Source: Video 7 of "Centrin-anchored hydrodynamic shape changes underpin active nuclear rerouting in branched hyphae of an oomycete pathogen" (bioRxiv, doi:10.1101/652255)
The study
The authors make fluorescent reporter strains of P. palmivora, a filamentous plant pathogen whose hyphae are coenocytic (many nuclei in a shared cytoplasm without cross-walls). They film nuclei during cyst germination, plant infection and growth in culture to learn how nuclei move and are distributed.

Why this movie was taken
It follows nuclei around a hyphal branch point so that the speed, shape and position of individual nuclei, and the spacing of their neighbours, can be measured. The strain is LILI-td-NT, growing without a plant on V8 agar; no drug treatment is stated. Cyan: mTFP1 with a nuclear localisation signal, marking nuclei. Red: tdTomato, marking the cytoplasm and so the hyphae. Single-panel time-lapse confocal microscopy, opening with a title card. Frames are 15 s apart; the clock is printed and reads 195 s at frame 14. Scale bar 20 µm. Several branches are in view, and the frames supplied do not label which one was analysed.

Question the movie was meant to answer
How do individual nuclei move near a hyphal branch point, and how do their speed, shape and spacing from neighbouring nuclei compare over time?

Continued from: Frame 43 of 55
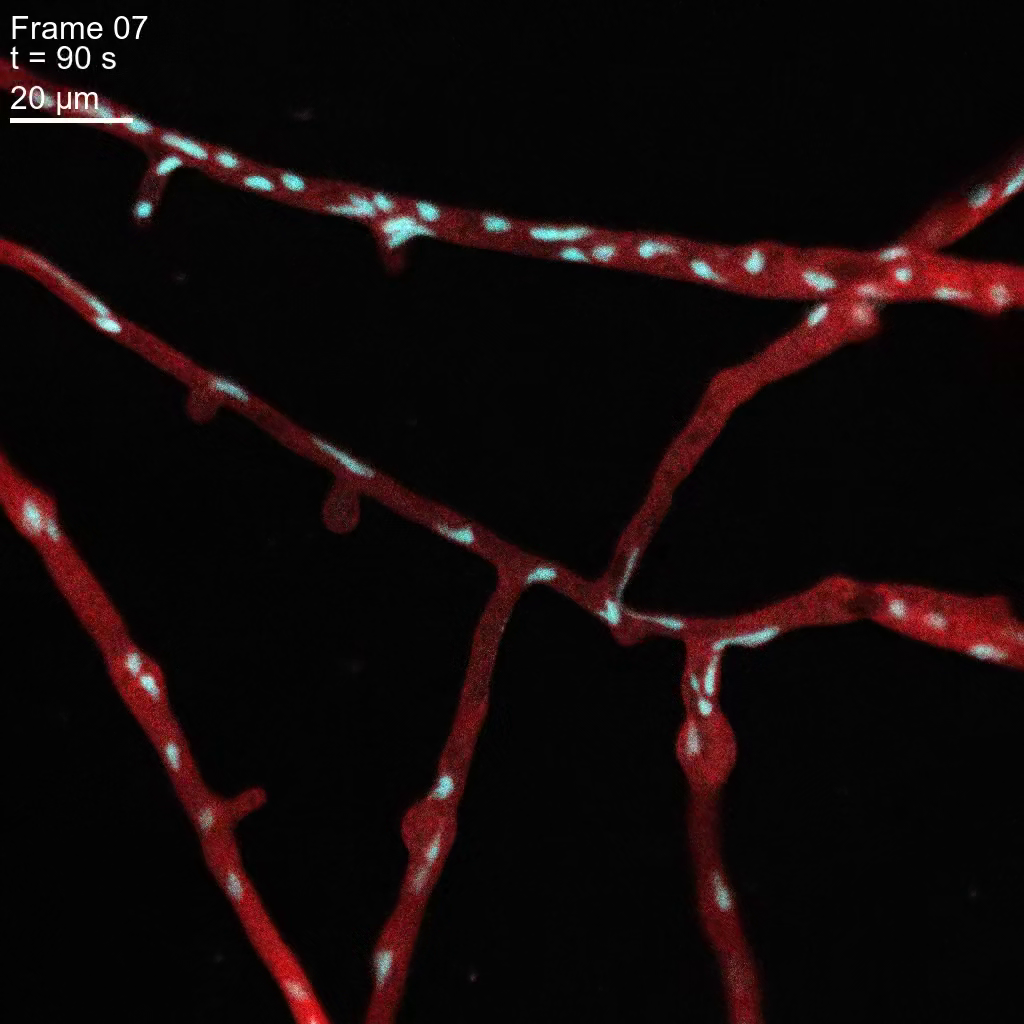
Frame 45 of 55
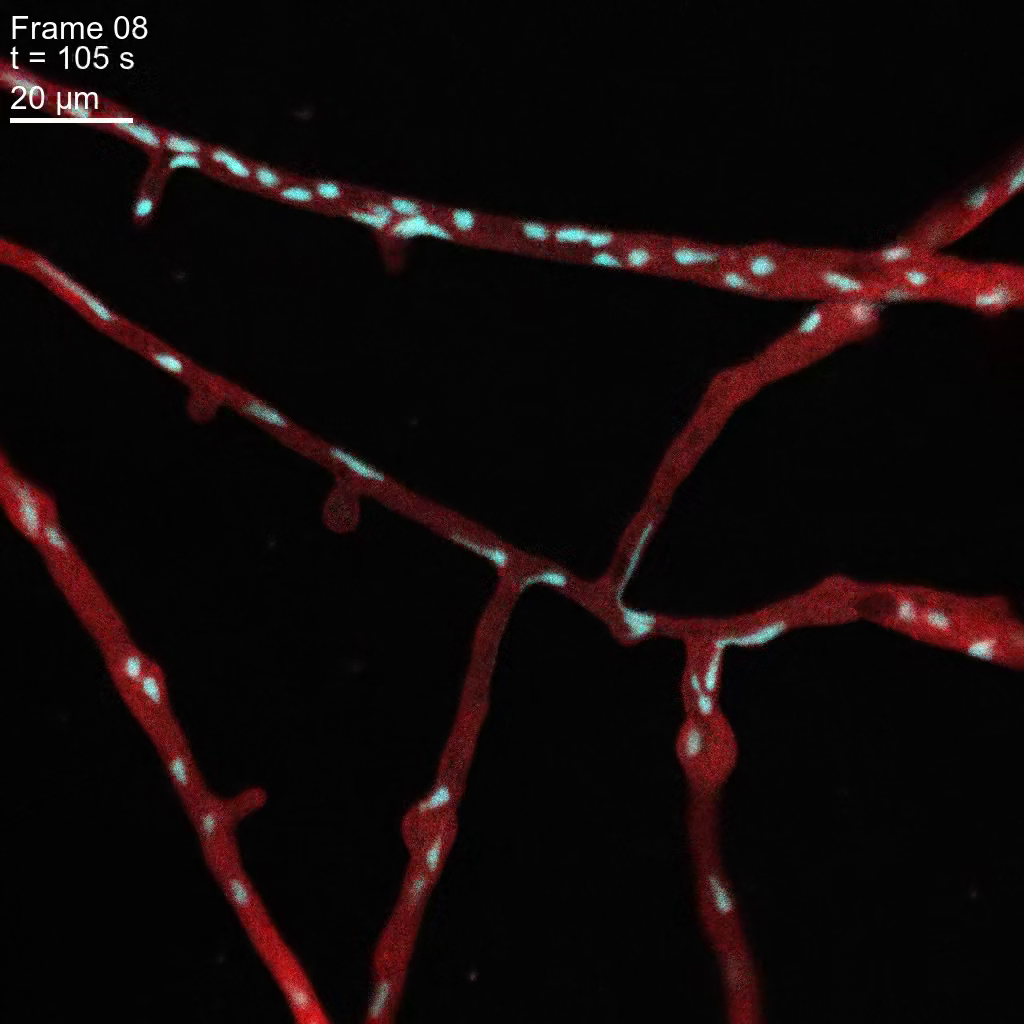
The threadlike nucleus now appears to be leaving for the connecting branch, reversing away from the junction ahead. Its tip climbs about 4-5 µm farther up the branch, and its thicker end, which lay toward the next junction, retracts by roughly 6 µm. The wedge-shaped nucleus advances about 4 µm the other way, although their signals now overlap, so this pairing is tentative. Opposite motion at one corner favours a motor pulling the thin end, but flow dividing there remains possible.

At the first junction, the nearest nucleus gains under 2 µm while its tail bends into the side-branch mouth, as if caught between two paths. The one behind stretches from about 6 to 9 µm: its front moves twice as far as its rear. The nucleus beside the bulb stays slow (2-3 µm). Farther back, the compact nucleus covers nearly 12 µm and leaves behind the elongated one, whose front gains only about 2 µm, so slowing is a property of single nuclei or sites.

In the dense hypha, most nuclei move 5-7 µm. The nucleus held at the second stub elongates out along the main tube, suggesting its anchor is loosening.

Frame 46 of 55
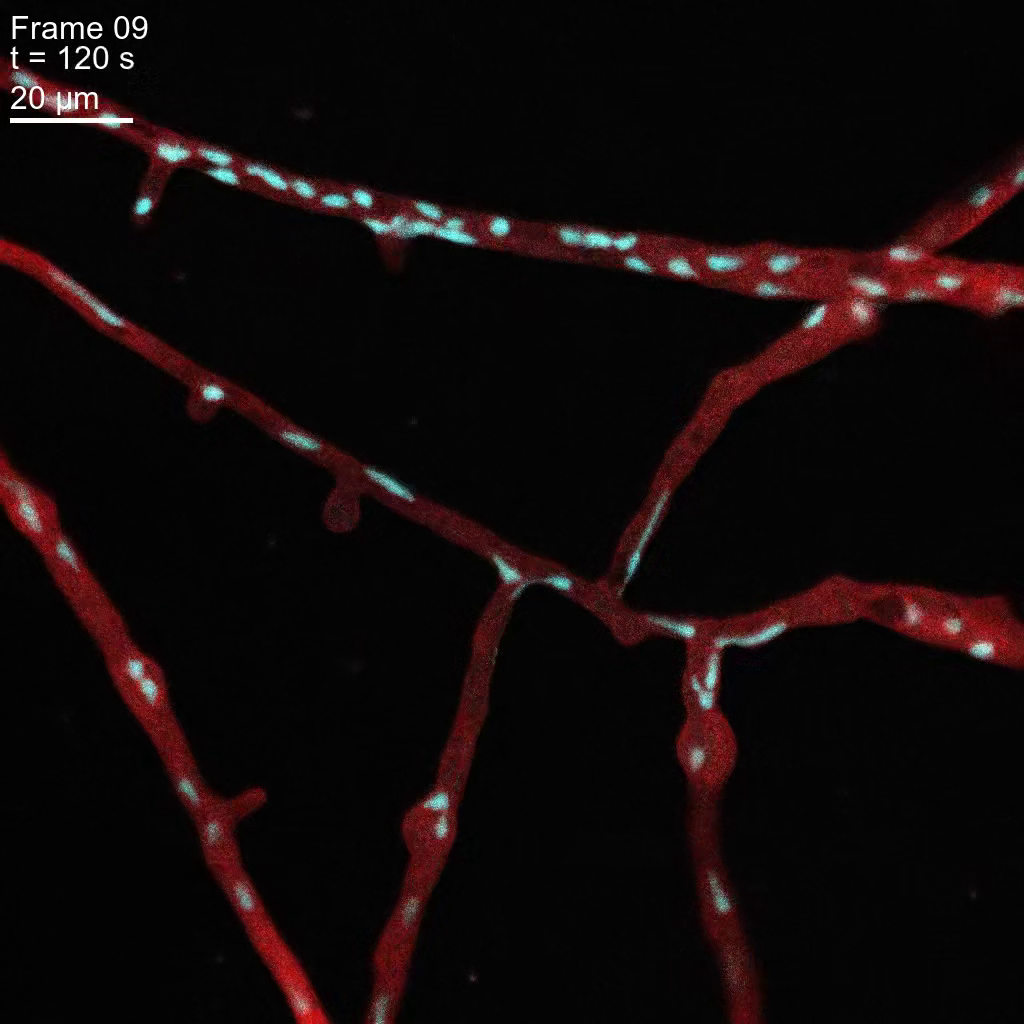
Two nuclei have now taken different routes from the same junction, confirming last interval's tentative pairing. The threadlike nucleus lies wholly or almost wholly in the connecting branch: its tip climbs about 5-6 µm and its body rounds the corner. The former wedge advances roughly 6 µm the other way as a spindle. Nearby nuclei thus choose separate paths, but dividing flow or a motor pull on the thread could still account for it.

The nucleus beside the bulb breaks free, moving about 6 µm, so its hold was temporary. At the first junction, though, the leader gains only about 1 µm with its tail still hooked round the branch mouth. The follower's rear catches up there, shortening it from about 9-10 to 6 µm, as if braking at the corner. Farther back, a nucleus rounds up at a small stub's mouth despite moving 8-9 µm, so compact shape does not mean slow.

In the dense hypha, many nuclei move 5-7 µm together, while the one in the first stub stays put.

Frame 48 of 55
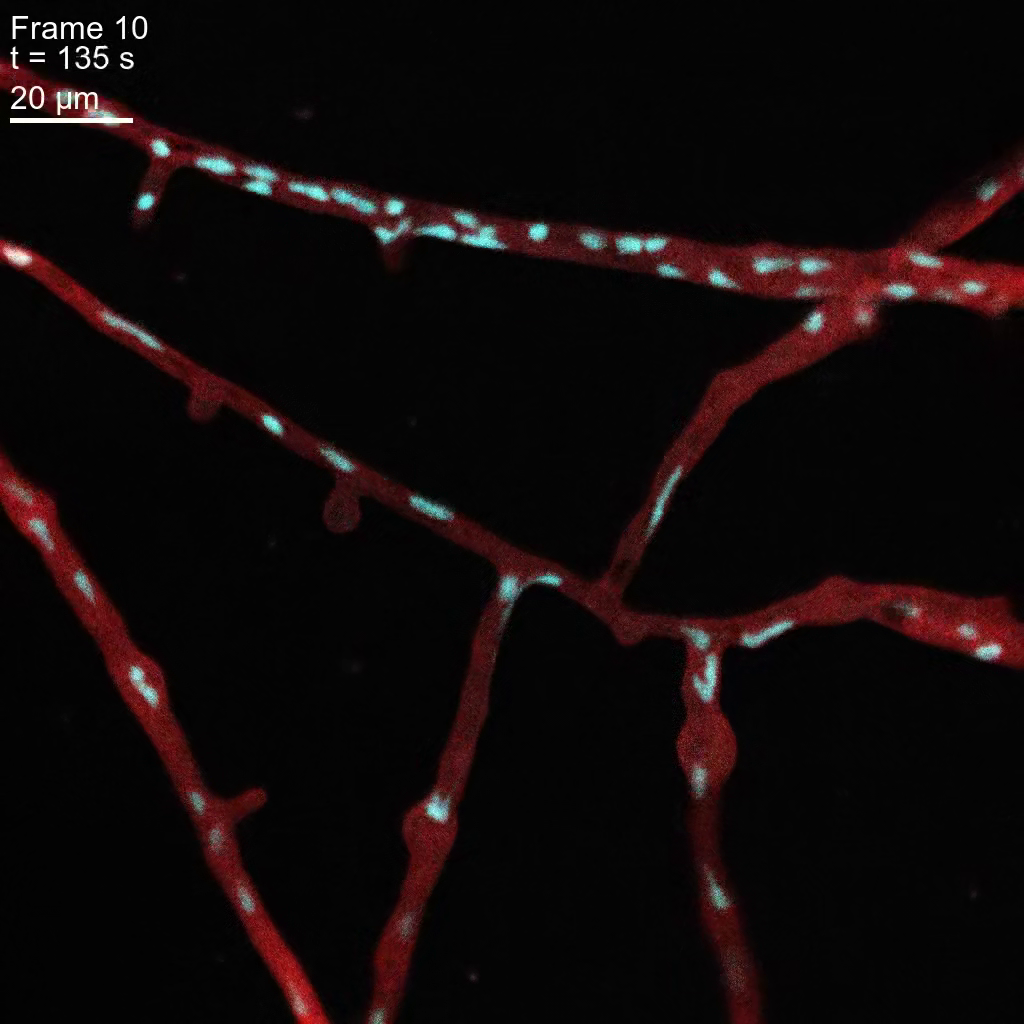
The first junction now draws its follower into the side branch while the leader begins to reverse. The follower turns into the branch mouth, moving about 3 µm, so its braking in the last interval now reads as the start of this turn. The leader had already passed the mouth, yet its body slips about 2 µm back, and its hooked tail now seems to run along the inner wall of the branch, past the follower. It is probably being pulled by that thin end, against the direction of the nuclei coming up behind; flow along the main tube would not do this, though flow diverting into the branch might. Nuclei behind still advance 6-11 µm, closing the gap to the follower from about 23 to 17 µm.

Elongation reverses as rear ends catch up. In the connecting branch, the former thread's rear moves about 8-9 µm but its tip only 4-5 µm, shortening it from roughly 16 to 13 µm. The long nucleus far back in the feeding hypha also shortens, from about 14 to 11 µm. This fits release of a rear tether or passage out of the bend. The round nucleus from the small stub leaves fast, at about 0.7 µm/s.

In the dense hypha, many nuclei move 5-7 µm together, while those at the second stub's mouth lag.

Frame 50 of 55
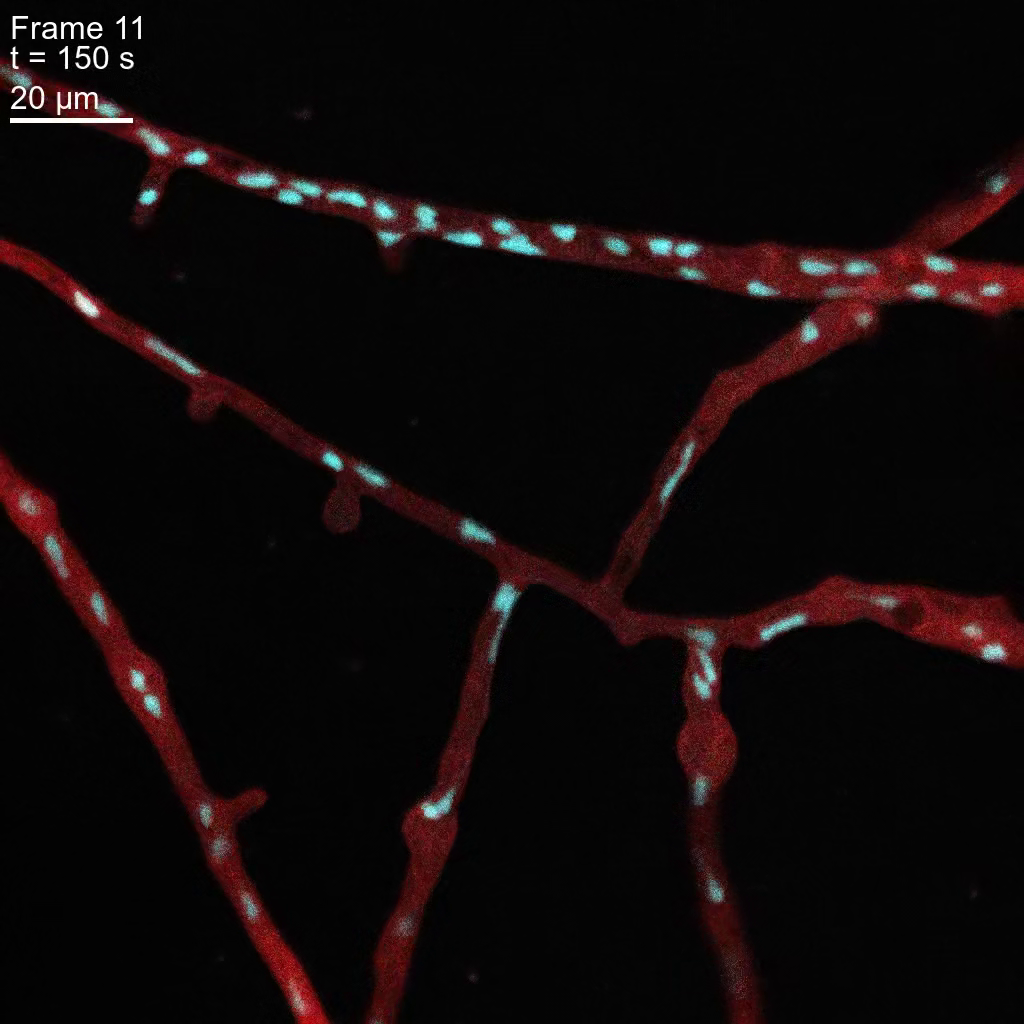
The nucleus that had passed the first junction completes its reversal and slips into the side branch, joining its follower. Its body has left the main hypha, and a compact nucleus plus a thin, elongated one line the branch neck. The thin one lies along the inner wall, where the hooked tail ran, and reaches 5-7 µm deeper than the tail did. It is therefore probably the reversed nucleus, drawn in thin end first and past the follower, although the two signals still overlap. Nuclei farther down this branch barely move, so strong flow into it is not evident, which favours a motor pull, although flow could slow in the bulge.

Upstream, nuclei keep advancing toward the junction at unequal rates. The next in line covers about 8 µm, shortening into a wedge. Behind it, a compact nucleus runs nearly 12 µm while its neighbour makes 6 µm, almost halving their gap (12 to 7 µm) beside the empty bulb. The rearmost travels about 14 µm (0.9 µm/s), among the fastest steps so far.

The former thread shortens only a little, from about 13 to 12 µm, as its rear gains slightly on its tip.

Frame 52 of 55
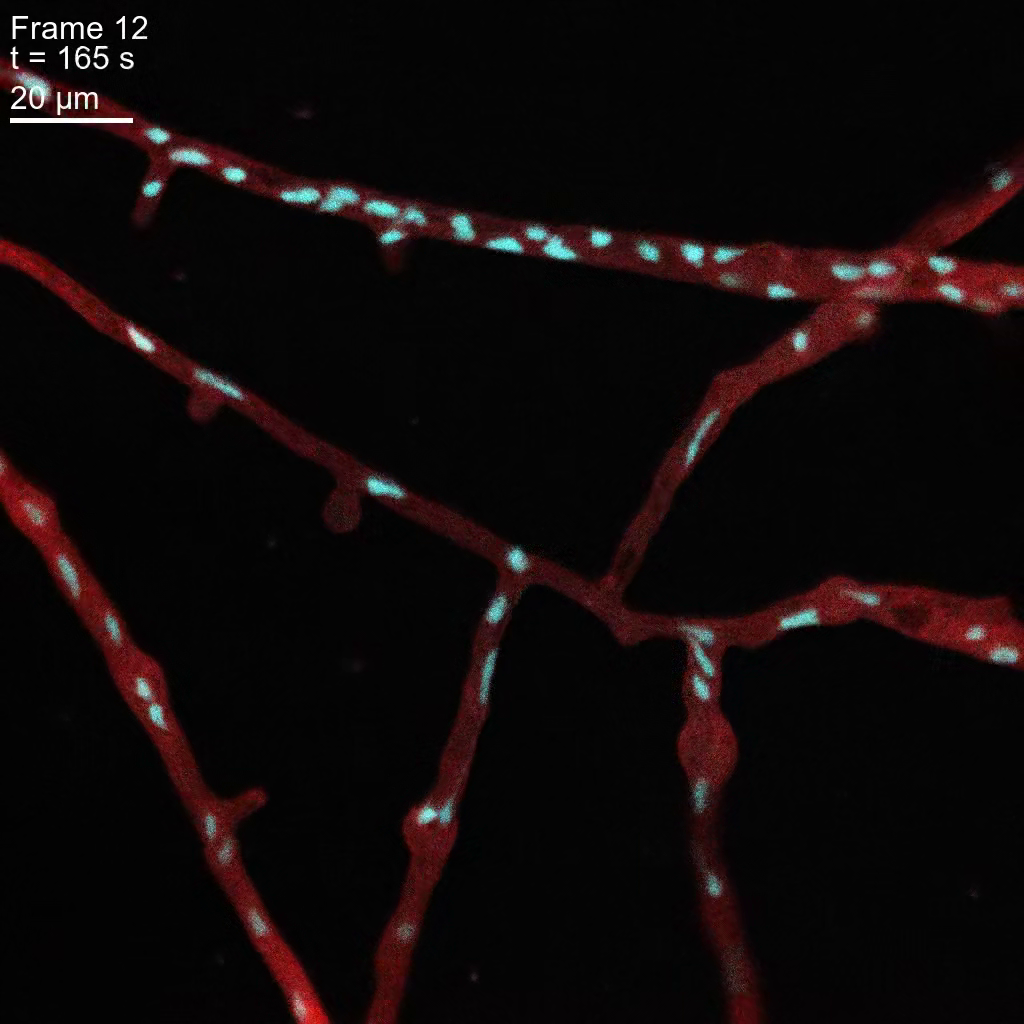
The side branch at the first junction now draws its two newly arrived nuclei apart: the thin one in front moves 6-7 µm outward, the compact one only 2-3 µm. The next nucleus travels about 8 µm and rounds up from a wedge at the branch mouth, but its route is not yet decided.

Upstream, speeds stay unequal. Beside the empty bulb, two nuclei have become one short, bright, kinked signal. It carries almost as much nuclear signal as the two did separately, so the faster one has probably moved 9-10 µm and now overlaps its slow neighbour, which moved only about 3 µm. Catching up like this needs more than uniform flow.

In the connecting branch, the former thread moves 6-8 µm and shortens to about 11 µm, while the nucleus ahead shifts about 2 µm back toward it. Opposed motion in one tube favours individual motor forces or local eddies over flow alone.

In the dense hypha, most nuclei again move 5-7 µm together. The nucleus at the second stub barely shifts, and the one inside the first stub creeps about 1.5 µm toward the main hypha.

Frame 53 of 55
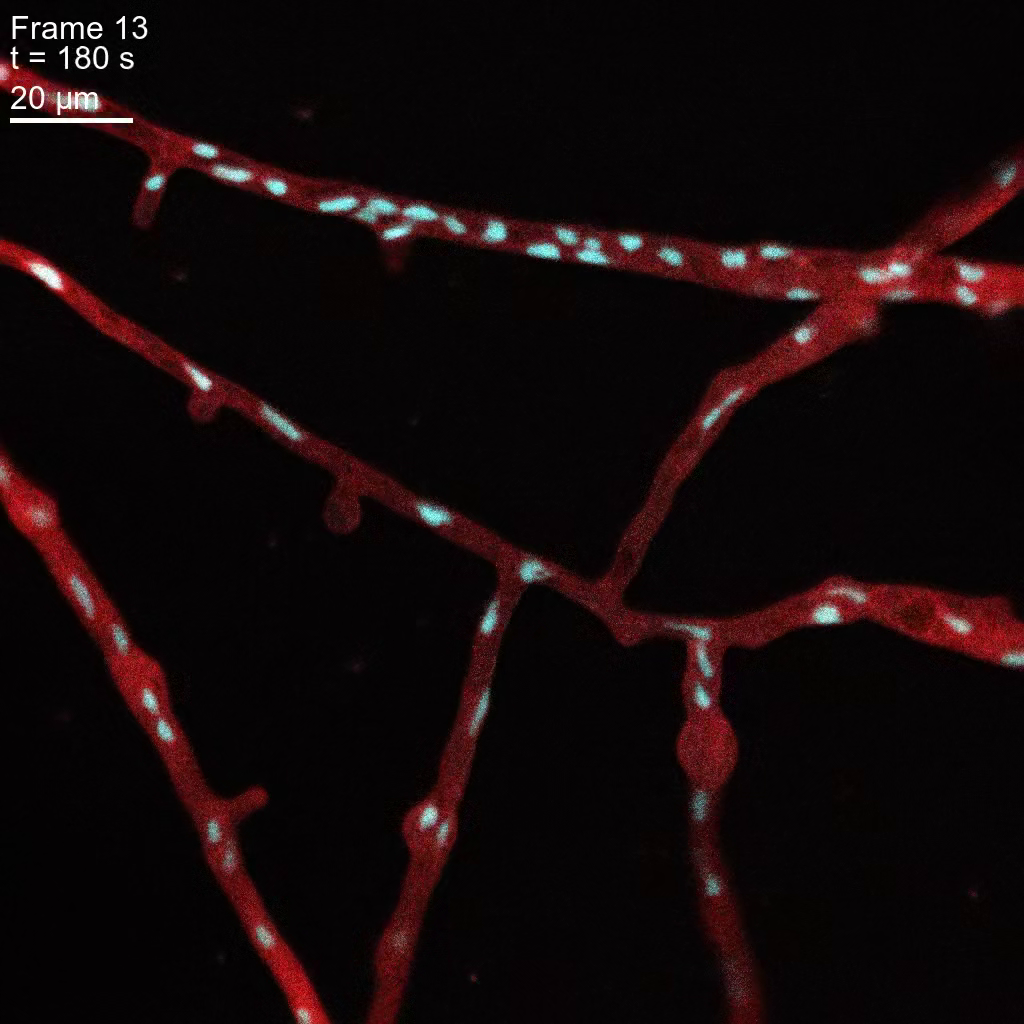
The first junction now passes its newest nucleus onward along the main hypha. The nucleus moves about 3 µm beyond the mouth that took the previous two, and a short point forms at its leading end. Successive nuclei can thus take different paths here, although the previous pair shows that a nucleus can still back up.

Upstream, three signals advance 9-12 µm (0.6-0.8 µm/s), a fairly uniform run that fits shared flow. The one past the bulb still holds nearly the signal of two nuclei, so the pair that met there is probably travelling on together. Slowing at the junction cuts the gap ahead of it from about 25 to 18 µm.

In the side branch, the thin nucleus gains another 6 µm and the compact one under 2 µm. At the next junction, a nucleus at the branch mouth extends about 3 µm backward along the main hypha, as the former thread once did. Beyond it, neighbours appear to shift in opposite directions, one advancing 4-5 µm and the other retreating about 3 µm. Individual motor forces would explain this better than one-way flow, but a local eddy is possible.

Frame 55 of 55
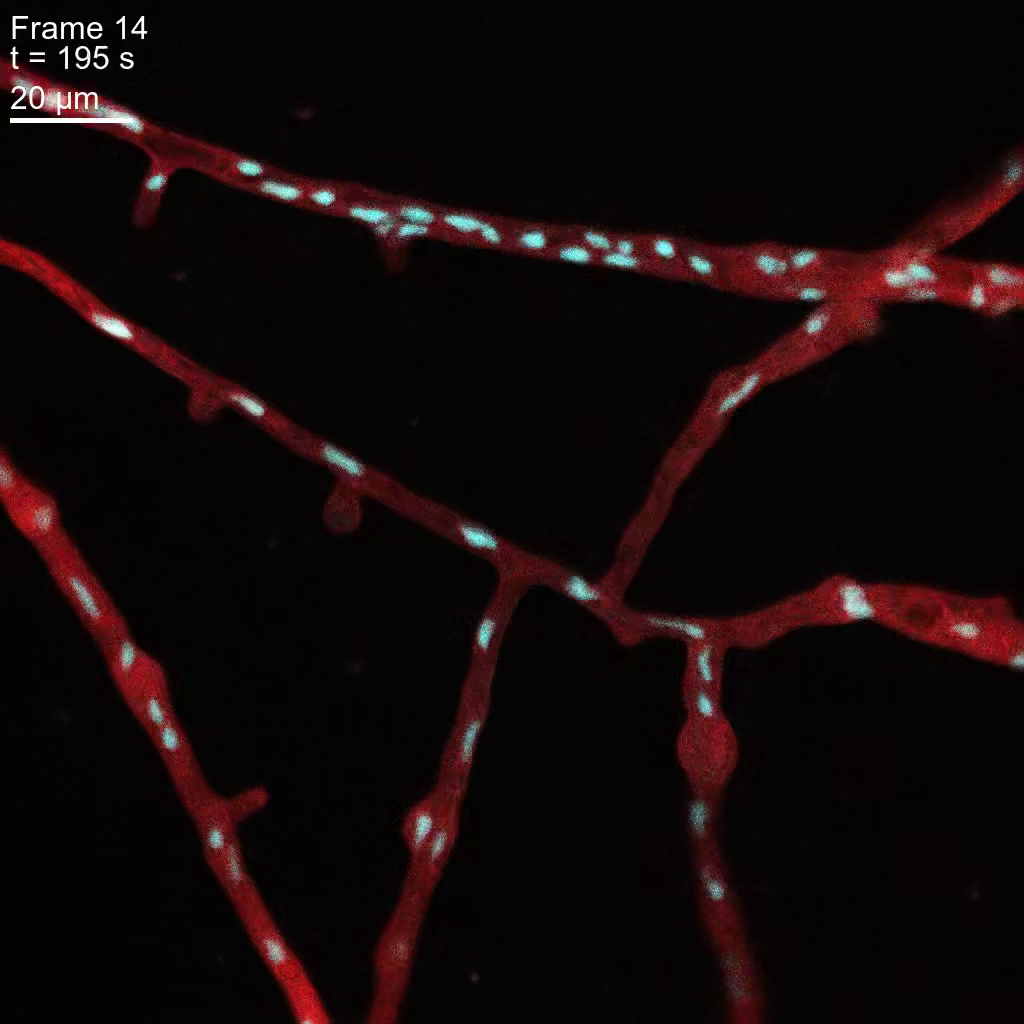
Nuclei in the feeding hypha now surge together, and the newest one leaves the first junction along the main hypha. It speeds up from about 3 to 8 µm per interval and nears the connecting branch, still compact, so any slowing at the corner was brief. The four behind cover 8-14 µm (0.5-0.9 µm/s), the rearmost fastest. Shared flow probably supplies the direction, but spacing still changes: one gap widens from about 15 to 18 µm while another closes from 30 to 25 µm.

Ahead, the nucleus at the next branch mouth extends its thin end another 2-3 µm toward the oncoming leader. Simple one-way flow would not draw it upstream, so motor pulling is likelier, although a local eddy is possible.

In the connecting branch, the nucleus that had slipped back advances about 2-3 µm, so its reversal was temporary. In the dense hypha, most nuclei move 5-8 µm as the first stub's stays put. The bulb remains empty: passing nuclei do not automatically populate an outgrowth.

